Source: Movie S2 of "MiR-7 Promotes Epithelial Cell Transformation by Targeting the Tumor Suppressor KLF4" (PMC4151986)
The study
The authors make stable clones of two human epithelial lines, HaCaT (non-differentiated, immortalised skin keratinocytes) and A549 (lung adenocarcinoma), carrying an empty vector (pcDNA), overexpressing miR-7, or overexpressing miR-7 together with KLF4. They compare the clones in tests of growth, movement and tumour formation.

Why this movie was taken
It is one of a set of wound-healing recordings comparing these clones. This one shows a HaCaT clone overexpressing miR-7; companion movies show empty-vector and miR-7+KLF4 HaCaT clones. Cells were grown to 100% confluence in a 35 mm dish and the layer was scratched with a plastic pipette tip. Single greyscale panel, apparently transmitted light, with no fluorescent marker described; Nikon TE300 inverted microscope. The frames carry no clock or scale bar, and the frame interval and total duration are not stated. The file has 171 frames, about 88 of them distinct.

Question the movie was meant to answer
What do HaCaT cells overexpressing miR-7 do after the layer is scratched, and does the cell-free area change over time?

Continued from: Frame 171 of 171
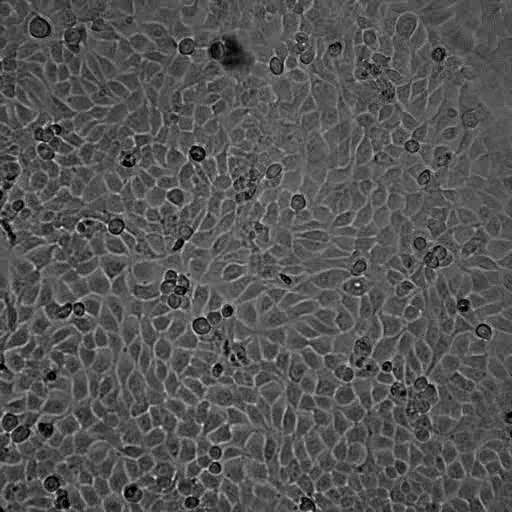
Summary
HaCaT keratinocytes close a scratch as two coupled sheets: edge cells spread and crawl, followers stay in contact, and divisions add cells. No clock is given, so times are frame numbers; the file holds about 40 distinct images, each repeated for three to five frames. At frame 1 the wound spans about half the field's height. Through frame 30, edge cells mainly flatten and reshape and both margins gain little. The lower sheet then advances locally behind a wedge-shaped cell (frames 30–52), which broadens into a shoulder (60–69), while the upper sheet lags. The wound is about a third of the field's height at frame 82 and a seventh at 116, with both sheets moving by 90–99. They appear to meet first around frame 133 and again by 142, leaving two pockets that spreading cells largely cover by 155–167. Some round cells show plate-like dark bars from about frame 9, and round cells give way to small pairs from about frame 18 onward, later at the wound edge itself; some daughters flatten back into the sheet. Other round cells fragment, probably dying. Frame 171 shows an almost continuous layer.

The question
After scratching, these miR-7-overexpressing HaCaT cells spread, migrate collectively and keep dividing, and the cell-free area falls from about half the field's height (frame 1) to a third (82), a seventh (116), separate pockets (142) and almost nothing (167–171). Companion recordings run on the same pattern of image changes. The empty-vector wound starts wider (roughly 60% of the field's height) and is still open at the end (about a quarter); the miR-7+KLF4 wound starts narrower (a bit under 30%) and is also still open (about a sixth). If magnification and frame interval match, smooth cell-free area lost between frames 5 and 116 is about 35% of the field here, 25% with empty vector and 10% with miR-7+KLF4. That suggests faster closure with extra miR-7, reversed by KLF4, but each is one recording of one clone with a different starting gap. It also contrasts with ovarian cancer cells, where miR-7 suppresses migration through EGFR (PMC4016102). KLF4 is a reported miR-7 target in prostate cancer cells (PMC4695167), but no movie measures it. How migration and division share the work remains open; crawling probably dominates.

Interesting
Closure accelerates: per distinct image, the gap loses roughly four times as much area at frames 69–116 as at 5–52, with the lower sheet leading at 52–82 and the upper then nearly matching it. Up to frame 69 the empty-vector clone has closed at least as much absolute area, so this clone's lead arises late. This could reflect recovery from tip damage, or gradual release of followers from crowding. The real rate depends on the unstated interval. Velocity mapping on timestamped replicates, with and without a proliferation block, would test it.

Cells round at the closing edge and yield pairs (frames 120–155), so division may supply spreading cells where space remains. I am fairly confident of division, less of its contribution. Round cells also appear in both companions, so rounding is not special to miR-7. Labelled-histone tracking and mitotic inhibition would test it.

Most round cells that divide are round for only a few distinct images, but one in the upper sheet stays round for about ten (to frame 56) and then shrinks and darkens, probably dying. Mitotic arrest or loosening from the layer could explain it; confidence is low. Tubulin, chromatin and caspase imaging across all clones would distinguish these and show whether miR-7 matters.

